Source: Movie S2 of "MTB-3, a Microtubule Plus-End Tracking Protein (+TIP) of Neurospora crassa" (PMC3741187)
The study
The authors tag MTB-3 with GFP and image it in living cells of the filamentous fungus N. crassa at several developmental stages, after cytoskeletal drugs and in motor-protein mutants. They also examine strains lacking the mtb-3 gene.

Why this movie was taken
It complements the confocal imaging by viewing the cell cortex with total internal reflection fluorescence microscopy (TIRFM), which detects only signal close to the coverslip. It shows one mature hypha expressing MTB-3-GFP; no drug or mutation is mentioned for this movie. It is a single panel, one channel, apparently in inverted contrast (darker means more MTB-3-GFP). The printed label says 10 frames/sec; the methods give camera frame times of 50-100 ms, but whether the label means acquisition or playback is not stated. There are 70 frames, with no clock and no scale bar. Hyphal regions are not labelled.

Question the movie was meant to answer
How is MTB-3-GFP distributed near the hyphal cortex, and how does it behave over time?

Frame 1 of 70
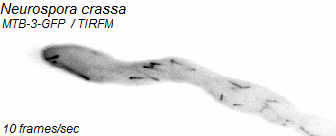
The hypha is a tip-growing cell whose microtubules run mostly along its length, serving as tracks on which motors carry vesicles and organelles toward and away from the apex. In other eukaryotes, EB1 proteins recognise the nucleotide state of recently added tubulin, so they concentrate at growing plus ends, recruit partner proteins there, and fall off as the lattice matures. If MTB-3 behaves the same way, each MTB-3-GFP streak marks a polymerising end rather than a whole microtubule, and this movie tests where such ends lie and how they move beneath the cortex.

Already the cortex holds many separate MTB-3-GFP streaks, from the rounded end, presumably the apex, back through the subapical hypha. One subapical streak is densest at its apex-facing end and fades behind, as expected of a plus end growing tipward, though a still frame cannot prove direction. Most streaks lie roughly along the axis, but farther back some are oblique or nearly transverse, suggesting a less aligned array. A long streak along the apical flank may be several ends or a decorated bundle. The haze between streaks is probably unbound MTB-3; its greater strength near the apex could reflect real enrichment or closer contact with the coverslip.

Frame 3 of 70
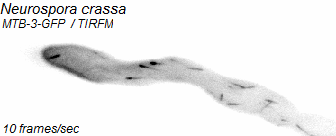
The cortical microtubules are growing, and in both directions. Two subapical MTB-3-GFP comets advance toward the apex in successive frames, dense end leading and fainter tail behind, which supports the plus-end reading of their shape. Farther back, several more streaks shift tipward, while one mid-hyphal streak extends away from the apex. Plus ends near this cortex therefore do not all point at the tip, and motors could find tracks of either polarity here. The short transverse streak barely moves, so it may be a slow or paused end.

Other streaks are lost just as quickly. The dense rear end of the long flank streak edges backward, then largely disappears, as does a spot beside the apex. MTB-3 may be unbinding as growth stops, or these ends may have grown out of the thin TIRF layer; the frames cannot separate the two. Such rapid loss makes a stable, decorated bundle less likely on that flank. The apical haze persists. Without a scale or confirmed timing, no growth rate follows.

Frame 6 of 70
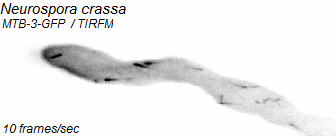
Growing microtubule ends in the same hypha are advancing at very different speeds. The lower subapical MTB-3-GFP comet moves tipward in every frame, with longer steps at the end, and covers roughly three to four times the distance of the upper pair. This comparison needs no time scale. All three keep a dense front, so the slower pair are probably still polymerising, perhaps hindered by crowding or contact, or partly growing in depth, which would shorten their projected path.

The streak at the apex stays put but strongly decorated. Stable decoration without advance suggests a nearly stalled end that retains MTB-3, or a short bundle, rather than a freely growing microtubule.

Farther back, an axial streak extends to the base of the still-stationary transverse one and goes no farther, possibly stopped by the flank or by contact, though they may merely overlap. Behind it, MTB-3-GFP takes on a wavy outline, suggesting a bent microtubule or several neighbouring ends.

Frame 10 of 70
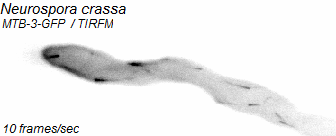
The lower subapical microtubule abruptly stalls in its tipward growth: its MTB-3-GFP comet advances strongly through frame 8, then barely creeps once it reaches the curved flank. It halts where a small, stationary MTB-3 spot already sat ahead of it in frames 6 and 7, and the two become one patch. It stays dense after slowing, so the end has probably met resistance there without yet losing its MTB-3 binding sites, although the other decorated end now adds to that signal. The earlier speed differences therefore partly reflect where each end was, not a fixed rate.

On the opposite flank, the trailing comet closes on the slower leader until the two are one dense patch, which suggests ends converging along a shared path, though TIRF cannot tell bundling from simple overlap.

Farther back, the transverse streak and the dense end at its base fade by frame 9, while a new axial streak strengthens beside the dimming wavy outline. A rearmost comet moves tipward, and the oppositely directed streak edges away from the apex, dense end leading, reinforcing mixed polarity. The apical streak only pivots slightly, still anchored or stalled.

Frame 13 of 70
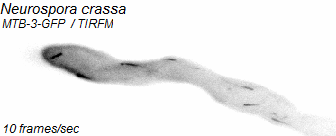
The lower subapical microtubule has only paused: its plus end resumes growth, and its tipward steps lengthen with each frame. The MTB-3-GFP comet tilts to follow the curved flank, so the cortex probably deflects the end and guides it toward the apex. Keeping MTB-3 through the slowdown fits an end that never lost its growing structure.

On the opposite flank, the dense patch advances more slowly and draws out into a thin streak with a small spot at its front. Two ends separating again would explain this, favouring temporary overlap over fusion, though one comet with uneven decoration would look similar.

The apical streak swings further off axis with little net advance, as if held near its front while the rest is pushed or bent. Farther back, two tipward comets continue, the opposite one still creeps rearward, and a streak strengthens on the mid-hyphal flank while its neighbour fades, by turnover or movement in depth.

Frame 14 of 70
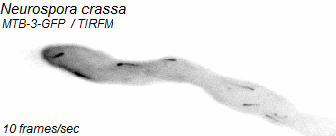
The leading plus end on the upper subapical flank is growing as one clear comet again: MTB-3-GFP gathers into a dense knob at the advancing front, and the streak behind it thins. That weakens my reading of two separating ends. More likely, new binding sites formed at the front as older ones behind matured and released MTB-3, although a trailing end catching up with the front would look similar.

On the opposite flank, the deflected end keeps creeping tipward along the cortex, in a smaller step than the upper one.

The apical streak, which I had treated as held near its front, is now densest at its end away from the apex, and that end has shifted slightly rearward. It may be a plus end growing away from the tip, though one frame cannot exclude sliding or tilting.

Farther back, the oppositely directed streak lengthens with its dense end still rearward, while the rearmost comet takes a long tipward step.

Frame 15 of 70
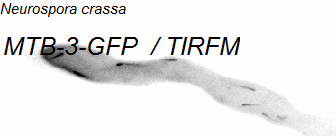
Plus ends in the subapical hypha keep growing tipward: the MTB-3-GFP comet on each flank takes another short step with its front still dense. Farther back, what looked like one tangled patch now separates into a leading comet that has moved tipward and a short, bent streak behind it. At least two microtubule ends were therefore probably overlapping there, and the long step I gave the rearmost comet may partly reflect that overlap.

The oppositely directed streak creeps rearward while its faint apex-facing tail shortens. That fits MTB-3 leaving older lattice faster than new sites form at the growing end, although the tail could also have dipped out of the TIRF layer.

The apical streak gains no further ground rearward and its dense end thins slightly, so my suggestion that it grows away from the tip is weakened; a stalled or pivoting end remains equally plausible. The enlarged label now hides part of the apex.

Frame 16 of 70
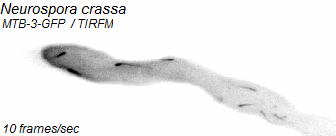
The microtubule near the apex is probably growing away from the tip. Both ends of its MTB-3-GFP streak shift rearward, and the denser end leads while the apex-facing end fades. Growth at the leading end with MTB-3 release behind would produce this, whereas a streak pivoting about a fixed point would not shift as a whole. This revives the rearward growth that the last frame, with the label lying over that end, seemed to weaken; sliding of the whole microtubule is still possible.

The deflected plus end approaches it from the opposite direction, taking a much longer tipward step along the flank than the upper subapical comet, so growing ends of both orientations may now lie close to the apex. The streak trailing on the upper flank hardly moves, with its dense part still at the end away from the tip, so it is not following the comet ahead. The one in the rear hypha advances tipward. With the apex uncovered, the diffuse MTB-3-GFP is strongest at its rim, but no discrete end is resolved there.

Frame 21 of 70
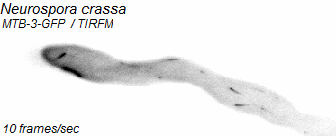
Cortical plus ends are turning over as much as they advance. The leading upper-flank comet is dense at frame 17, loses most of its MTB-3-GFP by frame 18, regains some at frame 19 slightly farther from the tip, then fades without moving on. A growth arrest or catastrophe with a brief, failed recovery fits this, though an end bending in and out of the TIRF layer would look alike. The streak trailing it stays in place and thins.

On the opposite flank, the deflected end nearly halts until a second dense patch appears just behind it at frame 19. The gap then fills and the front creeps tipward, so another microtubule has probably joined the same cortical path.

The apical streak slips bodily tipward at frames 17 and 18, then moves rearward again from frame 19 with its apex-facing end clearing as its rear end advances, so it ends near where it began. The slip needs sliding or pushing of the microtubule, whereas the steady shift that follows fits renewed growth away from the tip.

In the rear hypha, a spot strengthens at frame 17 and elongates into a tipward comet, through nucleation, rescue or entry into the TIRF layer, while the oppositely directed end continues rearward and fades.

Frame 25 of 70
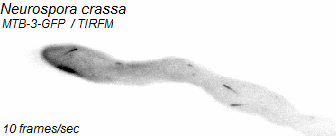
The microtubule near the apex is now clearly growing away from the tip: its dense MTB-3-GFP front runs rearward through frame 23, leaving a thinning tail toward the apex. A tethered microtubule would not keep gaining ground like this. The front slows on nearing the upper flank, and its path curves to run along it, so the cortex probably deflects rearward-growing ends as it did the tipward one.

On the opposite flank, the large MTB-3-GFP patch creeps toward the apex while its rear part fades. Tipward growth with MTB-3 release behind explains this, whether it holds one end or several sharing a path.

Farther back, the stationary flank streak disappears, by arrest or movement in depth. The small comet behind it advances but shortens its steps, whereas two rear-hyphal comets move tipward steadily, the lower more slowly. The oppositely directed rear streak fades out, so rearward growth is now clearest near the apex.

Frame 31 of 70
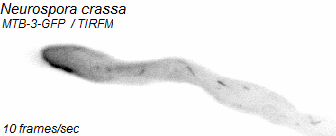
Microtubule growth at this cortex comes in limited runs, and several ends finish theirs where they meet the flank. The rearward-growing end near the apex edges a little farther along the upper flank until frame 28 while its MTB-3-GFP shortens from the apical side, then fades almost completely. Growth arrest after contact would explain that, though bending out of the TIRF layer remains possible. The lower rear comet speeds up, reversing the earlier speed ranking, reaches the flank and vanishes by frame 28.

On the lower apical flank, a thinner MTB-3-GFP front extends toward the apex while the dense rear stops shifting after frame 27. One end releasing MTB-3 behind it should have cleared that rear, so several ends probably share this path.

Replacement is quick: an oblique comet grows tipward through the narrow mid-hypha, and behind the apical region a faint curved streak works rearward, perhaps skirting an organelle. Rearward growth is therefore not confined to the apex. The V-shaped pair farthest back barely moves, suggesting crossing or bent microtubules.

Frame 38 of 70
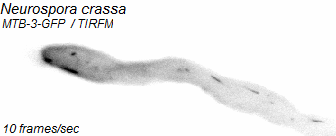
Two sets of plus ends near the apex are growing apart along the same flank. The leading MTB-3-GFP patch pulls forward and condenses into a compact spot beside the apical pole, while the dense patch behind it extends rearward, its tail thinning toward the apex. This supports several microtubules sharing the path, but corrects my picture of a static rear: by frame 38 it looks like a comet growing away from the tip.

On the other side of the apical dome, a spot appears at frame 35, intensifies and barely moves. An end growing toward the coverslip is likeliest, though nucleation or rescue there is possible.

In the rear hypha, a faint streak that flickers in and out through frame 35 strengthens at frame 36 and advances rearward, dense end leading. The slow comet ahead of it keeps moving tipward, so the two grow apart and mixed polarity persists far from the apex. The oblique mid-hyphal comet reaches the flank by frame 33 and then fades, another short run. The V-shaped pair becomes one axial streak, favouring two crossing microtubules with one lost, or one that straightened.

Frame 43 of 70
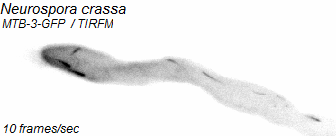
A plus end at the apical pole is now growing back into the hypha. The compact spot lengthens at frame 39, and its dense MTB-3-GFP front then runs rearward, trailing a thin curved tail that bends around the apex. The likeliest explanation is that a tipward-growing end met the apical cortex and was turned, so rearward ends here need not mean minus ends anchored at the tip. Handover to a second microtubule at the pole would look similar. Its steps shorten by frame 42 as it nears the flank, where the other dense patch continues rearward, confirming that as a comet.

The dome spot extends obliquely to the upper flank while its other end stays put, then thins, so I was wrong to treat it as an end growing only toward the coverslip.

In the mid-hypha, a faint patch becomes an oblique comet by frame 40, reaches the flank and follows it tipward while shortening. Another comet behind it advances tipward, and the rearward streak fades after frame 40.

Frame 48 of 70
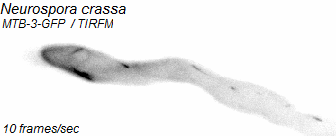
Two plus ends growing away from the tip are converging on the lower apical flank. The leading MTB-3-GFP patch pushes rearward until frame 45, then slows where the flank curves. The trailing end, last noted as slowing, keeps coming, and the gap closes by frame 46. MTB-3 clears from the apical side as the fronts bunch up, leaving one short, thick patch. A shared cortical path that slows the leader probably explains the merger, though bundling and overlap look alike here.

The oblique microtubule in the dome lies increasingly along the upper flank and loses MTB-3. At the subapical neck, a spot appears at frame 47 and becomes a dense streak one frame later, its darker end rearward; entry into the TIRF layer or rescue could produce this.

Tipward growth continues farther back. One mid-hyphal comet fades at the flank, while the comet behind it speeds up as its decoration thins. In the rear hypha, a new spot runs tipward, separately from a fading streak. The rearmost streak shortens from its apical side with little advance, suggesting a slow, rearward-facing end.

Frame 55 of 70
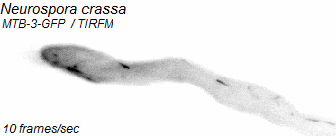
The merged patch on the lower apical flank pulls apart, with a plus end now growing toward the tip. From frame 51 its apical edge creeps tipward and holds dense MTB-3-GFP, while the rear extends slightly, thins and fades. Convergence in the last note was therefore probably overlap, not stable bundling; a tipward end may have been hidden among the rearward ones. By frames 54–55 small spots appear beside this patch and near the pole, probably ends newly entering the TIRF layer or nucleating there.

The neck streak stays dense but hardly moves, so a stalled end can evidently keep MTB-3. A rear-hyphal comet behaves similarly: it runs tipward, shortens its steps near the flank and halts by frame 53, as its decoration grows longer and denser. The oblique dome microtubule and the mid-hyphal comet fade at their flanks.

Farthest back, the slow streak now clearly moves rearward, and a second streak appears on its apical side by frame 50 and follows, strengthening the case for rearward-facing plus ends there.

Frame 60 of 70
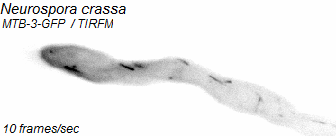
The neck microtubule has left its pause and is growing slowly away from the tip. Its apex-facing end stays put while the dense rear end of its MTB-3-GFP streak extends in small steps from frame 56. An end that kept MTB-3 through the pause has therefore resumed growth in the direction its denser end faced. Its full length stays decorated, suggesting slow MTB-3 release or several ends. A blurred patch strengthens just behind it from frame 58, probably an end rising into the TIRF layer.

The rear-hyphal comet I called halted had only paused: its front creeps tipward again and its decoration thins. Behind it, another streak emerges with its dense end rearward, so the two diverge as a V. At the mid-hyphal bend, a spot at frame 57 lengthens rearward along the flank. Farther back, a transverse streak builds from near the lower flank toward mid-hypha, dense end foremost by frame 60, so growth can also run across the cell.

Near the apex, the spot shifts toward the pole until frame 58, then holds; the flank patch creeps tipward while its rear clears.

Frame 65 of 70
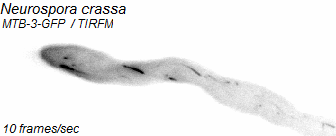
Two plus ends are now growing away from the tip at different speeds. The neck microtubule, slow until now, extends its dense MTB-3-GFP front rearward, but the end at the mid-hyphal bend, which follows the upper flank, covers one and a half to two times the distance. The neck streak also starts to thin and recede at its apex-facing end, so its even decoration probably reflected slow growth rather than unusual MTB-3 retention. The blurred patch beside it is gone by frame 65 as the streak's rear thickens: either its end joined this path or it sank from the TIRF layer.

Opposite the bend, a spot creeps tipward, then stalls and fades. A second appears at frame 62 and becomes a dense tipward comet whose steps shorten as it approaches the first.

The transverse end gains little ground and fades after frame 62, another short run. Near the apex the polar spot disappears, another strengthens inside the dome, and the flank patch creeps tipward. The rearmost streak continues rearward.

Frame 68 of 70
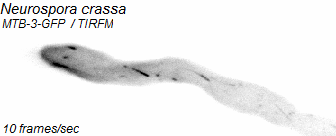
Plus ends from opposite directions are approaching each other between the neck and the mid-hyphal bend. The neck microtubule keeps growing away from the tip, its dense MTB-3-GFP front advancing every frame while its apex-facing tail thins and breaks up. The small spot opposite the bend moves tipward toward it in lengthening steps and brightens by frame 68, so the end I described as stalled and fading had probably only paused. The comet behind it stops advancing, then loses decoration from its tipward front, consistent with growth arrest. The rearward end at the bend continues along the flank while its tail fades.

At the apex, the lower-flank patch lunges tipward at frame 68 after barely moving. A new streak appears on the opposite dome flank at frame 67 and is dense one frame later, through entry into the TIRF layer, rescue or nucleation. The interior spot stays put. In the rear hypha, a faint oblique streak lengthens, whereas the rearmost one fades or leaves the field.

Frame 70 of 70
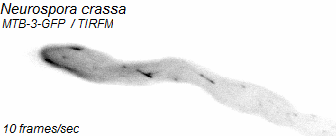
Plus ends growing in opposite directions have now met at the neck. The small MTB-3-GFP comet lengthens as it runs tipward and reaches the rear of the neck streak at frame 70, making a Y. The neck front, still growing away from the tip, takes shorter steps as they meet, so contact may be slowing it, though the two could simply overlap. The comet behind keeps fading.

At the apex, the lower-flank plus end has entered a sustained run: its dense front advances tipward in each frame, following the curved cortex almost to the pole. Opposite it, the new dome streak lengthens rearward, supporting growth from the apical region, while the interior spot fades. The end at the bend and a rear-hyphal spot with a vanishing tail also grow rearward.

The movie thus ends as it began: MTB-3 marks short-lived, growing ends of both orientations beneath the cortex, moving in runs and pauses and often guided by the flanks.

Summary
Microtubules in this hypha grow just beneath the plasma membrane. MTB-3-GFP appears to bind their fresh plus ends and leave as the lattice ages, giving comets with dense fronts and fading tails. Times are frame numbers because the real interval is uncertain. The hyphal tip itself does not measurably extend in the movie.

In frames 1–14, comets on both subapical flanks grew tipward; one paused at the curved flank in frames 8–10, beside a stationary MTB-3 spot, and resumed by frame 13. A rear-hyphal end grew away from the tip. In frames 17–31, several ends lost MTB-3 by arrest, catastrophe or leaving the TIRF layer. An end near the apex, after slipping back and forth, grew steadily rearward in frames 19–25. In frames 32–48, a patch reached the apical pole, and a rearward comet left it from frame 39, joining another by frame 46. In frames 49–70, that patch separated, the neck microtubule paused until frame 55, then grew rearward and met a tipward comet at frame 70, and the lower-flank end ran almost to the pole. The apical haze persisted throughout.

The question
The movie answers the distribution clearly and the dynamics partly. MTB-3-GFP lies near the cortex as separate, mostly axial comets from apex to rear hypha, over a diffuse signal strongest at the apex (frames 1, 25 and 70). That gradient is probably mostly closer contact with the coverslip: the paper's confocal movie (S1) shows nearly even diffuse MTB-3-GFP behind the tip. Comets move both ways, for example tipward in frames 1–14 and 68–70, rearward in frames 19–25, 39–48 and 56–70. They pause, follow flanks and vanish within tens of frames. Without a tubulin marker, plus-end identity is inferred, and loss cannot be separated from leaving the TIRF layer. No growth rate follows. One subapical comet crossed nearly two widths of the hyphal neck in 13 frames. For a hypha about 7 µm wide, as measured elsewhere (PMC6613077), 10 frames/sec acquisition would mean about 10 µm/s, implausibly fast, so the label probably gives playback speed. In that case the still tip means this hypha had slowed or stopped, unlike the one in movie S1, which advanced by more than its width in about a minute; microtubule turnover continued without visible extension.

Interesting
First, microtubules may turn at the apex. The polar patch became a rearward comet with a curved tail (frames 38–43), so rearward ends need not start from minus ends at the tip. Confidence is moderate to low, because handover to another microtubule looks similar, and other work reports both plus and minus ends at N. crassa tips (PMC5133687). Two-colour tubulin and MTB-3 imaging in three dimensions would test this.

Second, the cortex may guide and slow plus ends. Comets slowed at flanks in frames 8–10 and 23–28, then resumed, turned or faded. Confidence is moderate for guidance, since the thin imaged layer ends near the flanks, and low for contact causing arrest. Growth in microfabricated channels of varied curvature, with tubulin labelled, could separate contact from bending in depth.

Third, opposing ends share paths, merging and separating (frames 46–55) or meeting at the neck (frame 70). This could reflect crosslinking or a preferred cortical track; confidence is low, since overlap suffices. Deleting candidate crosslinkers, such as an Ase1/PRC1 homologue, and counting encounters would test it.

